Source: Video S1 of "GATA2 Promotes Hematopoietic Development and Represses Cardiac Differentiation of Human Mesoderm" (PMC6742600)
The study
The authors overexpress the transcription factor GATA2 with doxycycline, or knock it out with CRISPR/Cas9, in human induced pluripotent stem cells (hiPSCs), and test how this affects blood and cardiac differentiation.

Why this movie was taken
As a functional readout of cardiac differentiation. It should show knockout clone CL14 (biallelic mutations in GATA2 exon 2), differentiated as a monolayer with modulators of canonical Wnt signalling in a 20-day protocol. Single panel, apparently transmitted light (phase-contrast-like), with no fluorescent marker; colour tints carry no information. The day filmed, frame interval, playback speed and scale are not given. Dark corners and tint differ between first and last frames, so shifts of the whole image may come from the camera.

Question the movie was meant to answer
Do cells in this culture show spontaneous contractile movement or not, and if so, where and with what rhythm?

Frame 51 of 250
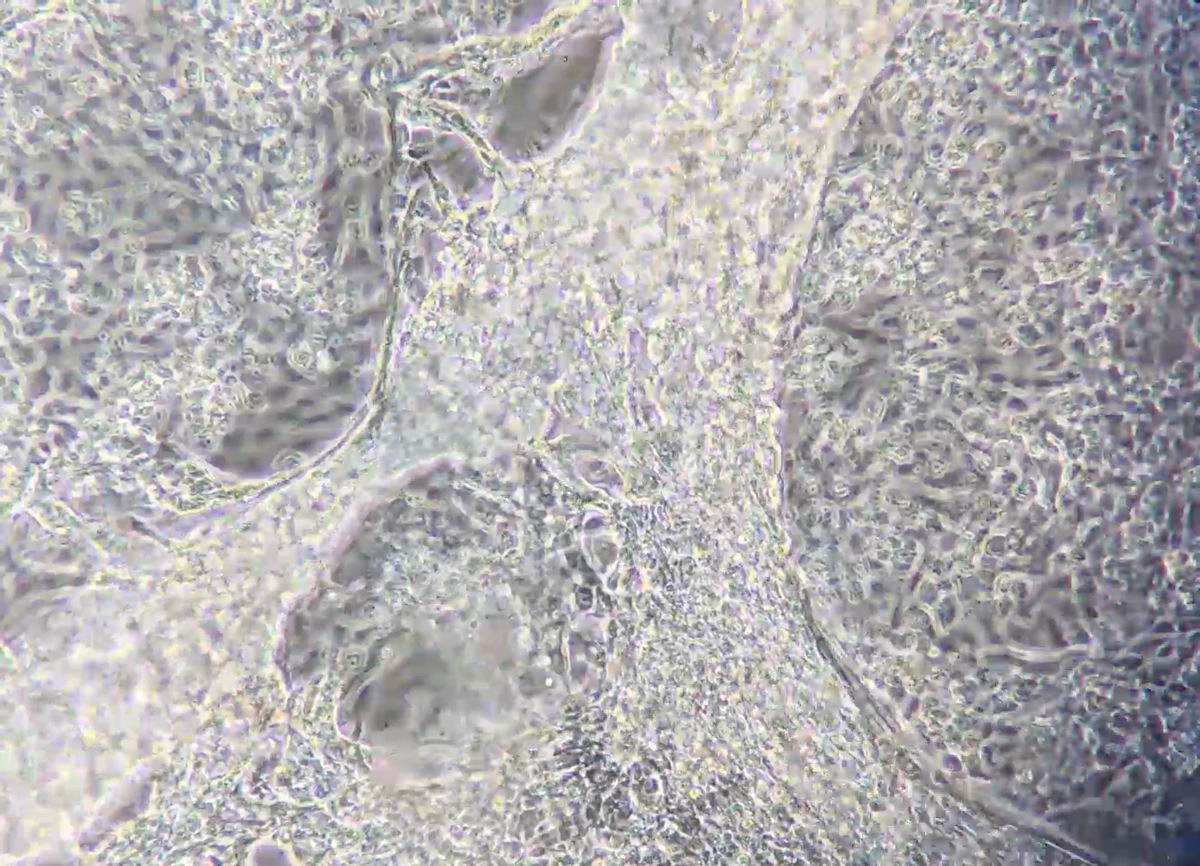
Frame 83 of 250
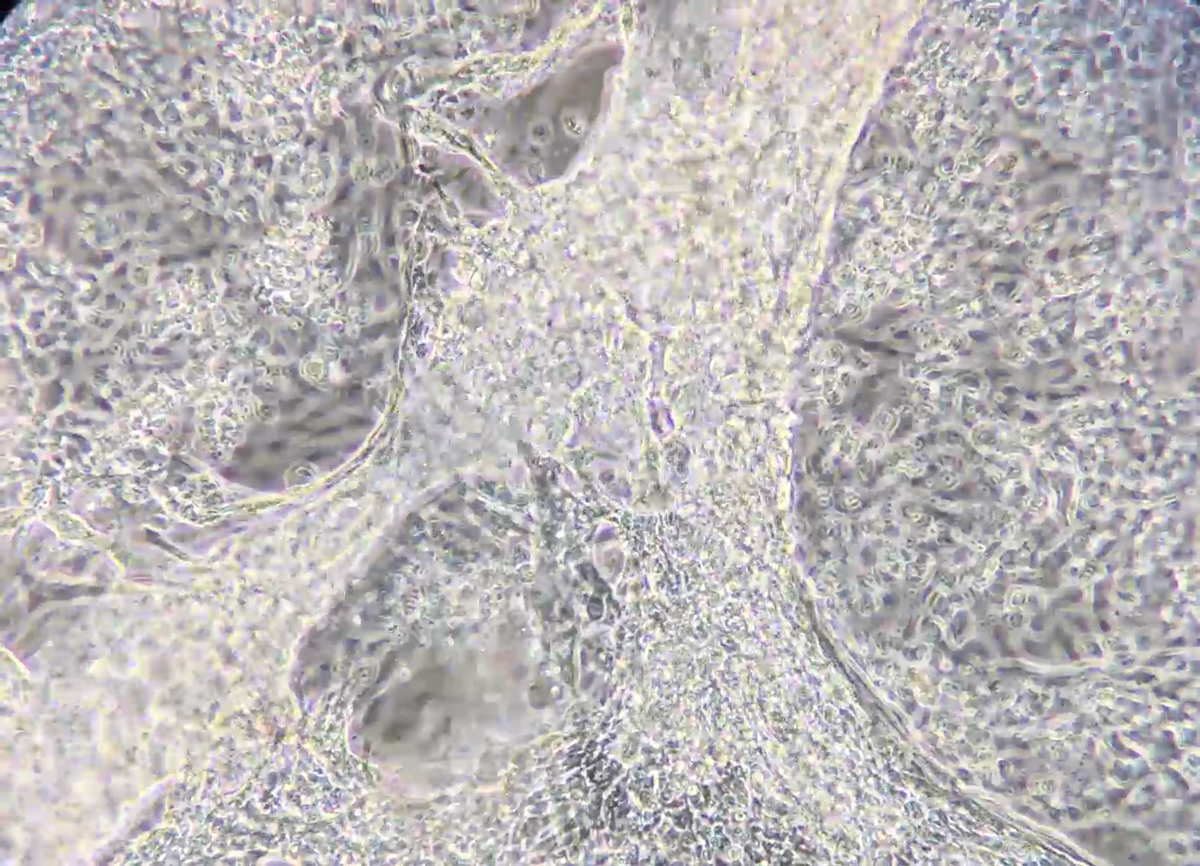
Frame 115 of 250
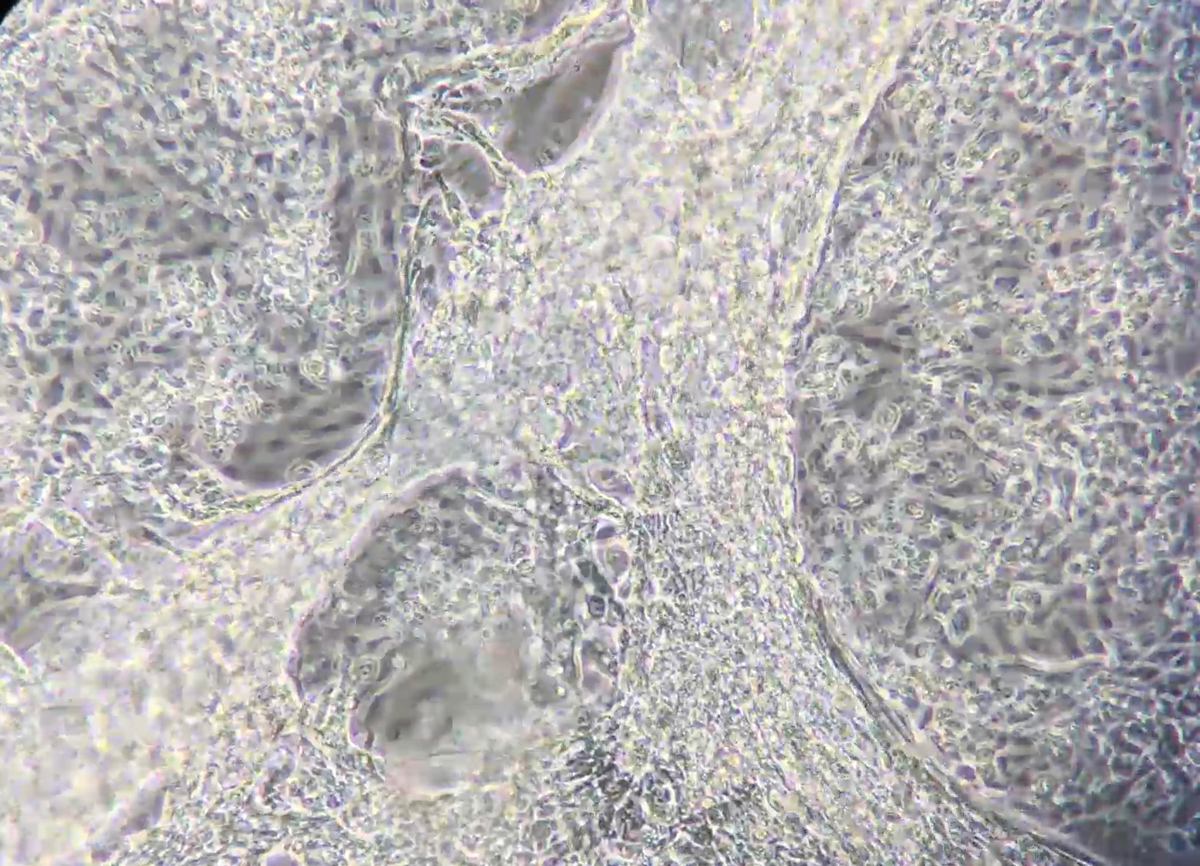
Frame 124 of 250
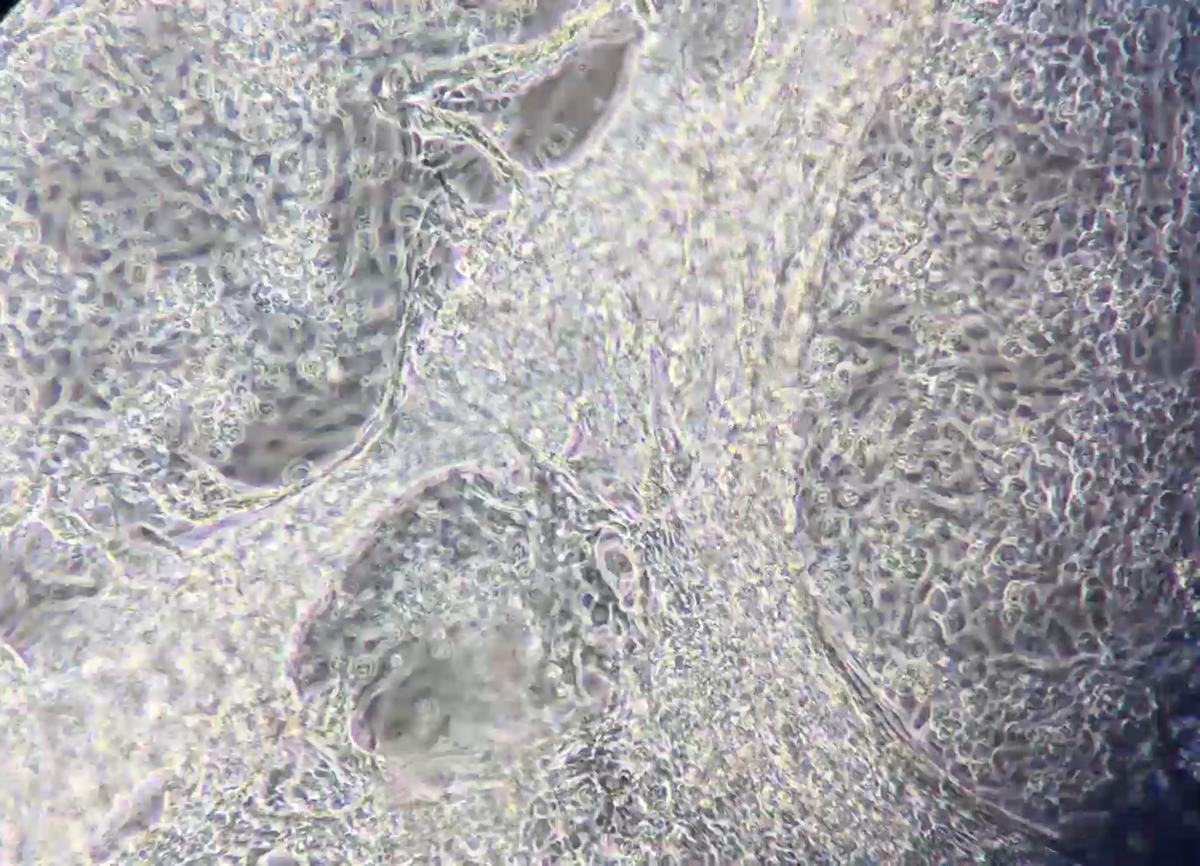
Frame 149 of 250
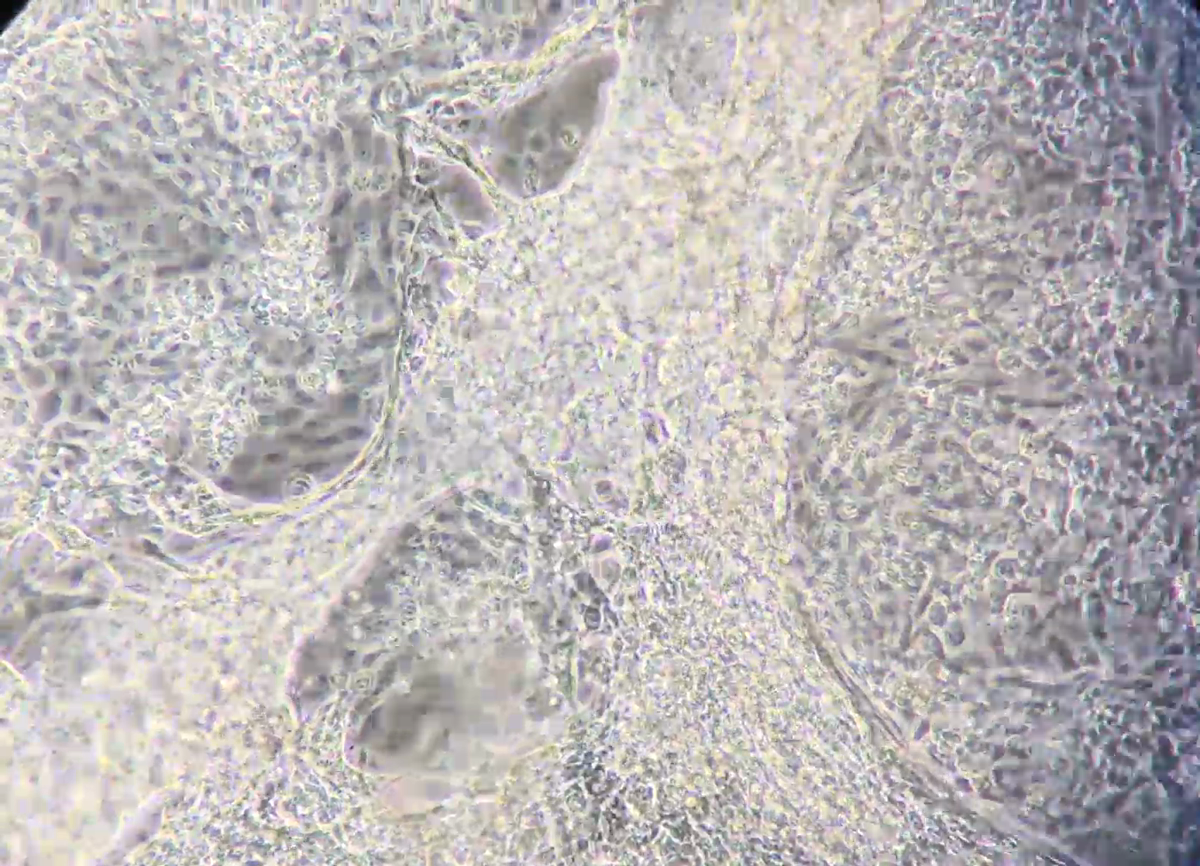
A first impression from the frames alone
The beat may be a re-entrant wave circling the rounded pocket, not a pacemaker at the cord's lower end. Seen: each cycle goes lower cord, neck (with the upper cord), then the branch on the pocket's other side. This keeps one sense of rotation around thinner tissue and repeats about every 64 frames. Measured in the notes: peak shortening is near frames 55, 61 and 79, with the lower cord again at 120, then 126, 141 and 184. Known: an inexcitable island in a slowly conducting heart-cell sheet can anchor a circulating wave with a fixed direction and a very regular period. Inference: if the tissue below the pocket conducts, the roughly 41 frames between branch and next lower-cord peak could be the return leg. The notes assume a pacemaker at or beyond the lower end and never tested that leg. A pacemaker remains simpler, because no wave has been shown under the pocket and the interval looks quiet.

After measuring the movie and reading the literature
Beat wave splits around hole, not circling it
In this one movie of beating human stem-cell-derived heart tissue, the tissue under a rounded hole contracts right after the right-hand cord and then stays quiet (two of two fully visible beats), so the beat looks like a wave entering at the lower right and passing the hole, not one circling it.

The limits come first. This is one movie of one pocket, showing movement, not electrical activity, and the tissue below the pocket is fully visible for two beats and one quiet interval only.

Thick tissue around a rounded pocket contracts about every 63.5 frames. The first reader saw lower cord, neck and branch contract in turn and proposed a wave circling the pocket and returning unseen beneath it. That needs the branch to be activated from its neck end, and the tissue below to contract between branch and next cord beat, running towards the cord.

I measured local area strain rate in a closed ring of windows. The cord is activated from the lower-right edge in 3 of 3 complete beats and the contraction goes up through the neck. Tissue under the pocket contracts almost with the cord: frame 56 at x=630, 59 at 480, 64 at 320, leftward, away from the cord, in 2 of 2 fully visible beats and by two methods. In frames 85-113, when a return wave should pass, it is silent (at worst -0.16 %/frame, against -0.56 to -1.17 during the beat). Injected shortening of 0.5 %/frame was recovered at -0.30, noise 0.12; a wave of 0.25 could be missed.

The branch also runs the wrong way. In 4 of 4 beats contraction starts at lower left and climbs towards the neck.

One observation seemed to favour the circling wave: the pocket's left rim shortens at 60-64 in 3 of 3 beats, just after the neck. But it does so nearly all at once, the strip just outside it does not shorten then, and the rim stretches when that strip contracts at 79-83. That looks passive. HiPSC sheets on rigid plastic are known to show such mutual stretching, so weak shortening under the pocket may be partly passive too.

Seen, then: contraction entering at the lower right and passing both sides of the pocket, and a left domain following after 21-24 frames. Not seen: what starts the beat, or what triggers the left domain. I looked for a path from the under-pocket strip to the left and found two separate events, near 65 and 80, with no steady travel between; the left field also fits one plane poorly. An off-screen link, two matched pacemakers or a larger loop all remain possible.

The second knockout movie beats almost together across its field; the Dox movie shows no clear rhythm. The paper uses the movies only to show beating. Re-entry in rings of such cells is already published. The re-entry claim should be dropped.

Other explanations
1. Re-entry in the claimed sense. For: order of three windows, regular period, rim shortening at 60-64 (3 of 3 beats). Against: under-pocket leg reversed (2 of 2), branch reversed (4 of 4), return leg silent (1 of 1 visible interval). A very weak return (0.25 %/frame or less) or one below y 850 is not excluded, but would not fix the reversed branch. About 0.02.
2. Re-entry in the opposite sense. For: under-pocket and left legs run that way. Against: neck and cord fire upward from the lower right, with the cord silent between left activation and its next beat. About 0.02.
3. Larger loop closing outside the field. For: unexplained 39-42 frame gap, both ends at field edges. Against: no direct evidence. About 0.07.
4. Two independent pacemakers of nearly equal rate. For: left and right activate from different edges and no link was seen. Against: delay held to +/-1.3 frames, but over only 3 beats. About 0.12.
5. Passive motion. Likely at the pocket rim, which moves opposite to its neighbour, and possible between neck and branch and under the pocket. It removes, not supplies, a return leg.
6. Drift or compression. Unlikely: strain ignores shift, controls are flat, two methods agree.

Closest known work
NEAREST: PMC7070090 (opened, passages): spontaneous re-entrant waves in rings of hiPSC heart cells at about 2-4 Hz; rings without re-entry beat at 0.21 Hz. Same: closed ring of these cells round a hole. Differs: there calcium imaging shows circulation; here two arms diverge and the return leg is silent.
PMC9299844 (opened, passages): monolayers on rigid plastic show multiphasic local contraction despite identical action potentials, and modelling shows neighbours stretching each other. Same: rim and neighbour moving oppositely. Differs: no wave path round a hole.
PMC8920264 (opened, passages): pacemaker regions and their relocation in stem-cell-derived cultures. Differs: no change of entry side here over 3 complete beats.
PMC4452796 (abstract in search only): re-entry in rat monolayers commoner on glass than PDMS.
LEFT AS NEW: nothing of general interest; only the measured order and 22-frame left delay in this one culture, unexplained.

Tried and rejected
Strain relative to one reference frame: good for the cord, but bottom windows failed after drift and the peak times were ambiguous; replaced by 4-frame strain rate with out-of-view pixels masked. Reading the left-rim shortening at 60-64 as a wave going neck to branch: tested and rejected. Looking for a continuous path from the under-pocket strip to the left domain: not found, so an earlier suggestion of slow conduction along it is not kept as shown. Strain between neck and branch around (540,430) is very large (-4.3 %/frame) and opposite to neighbours, so not used as conduction evidence. Seconds, micrometres and true wave speed not given: playback speed and scale unknown. First phase-correlation call failed and was rerun.

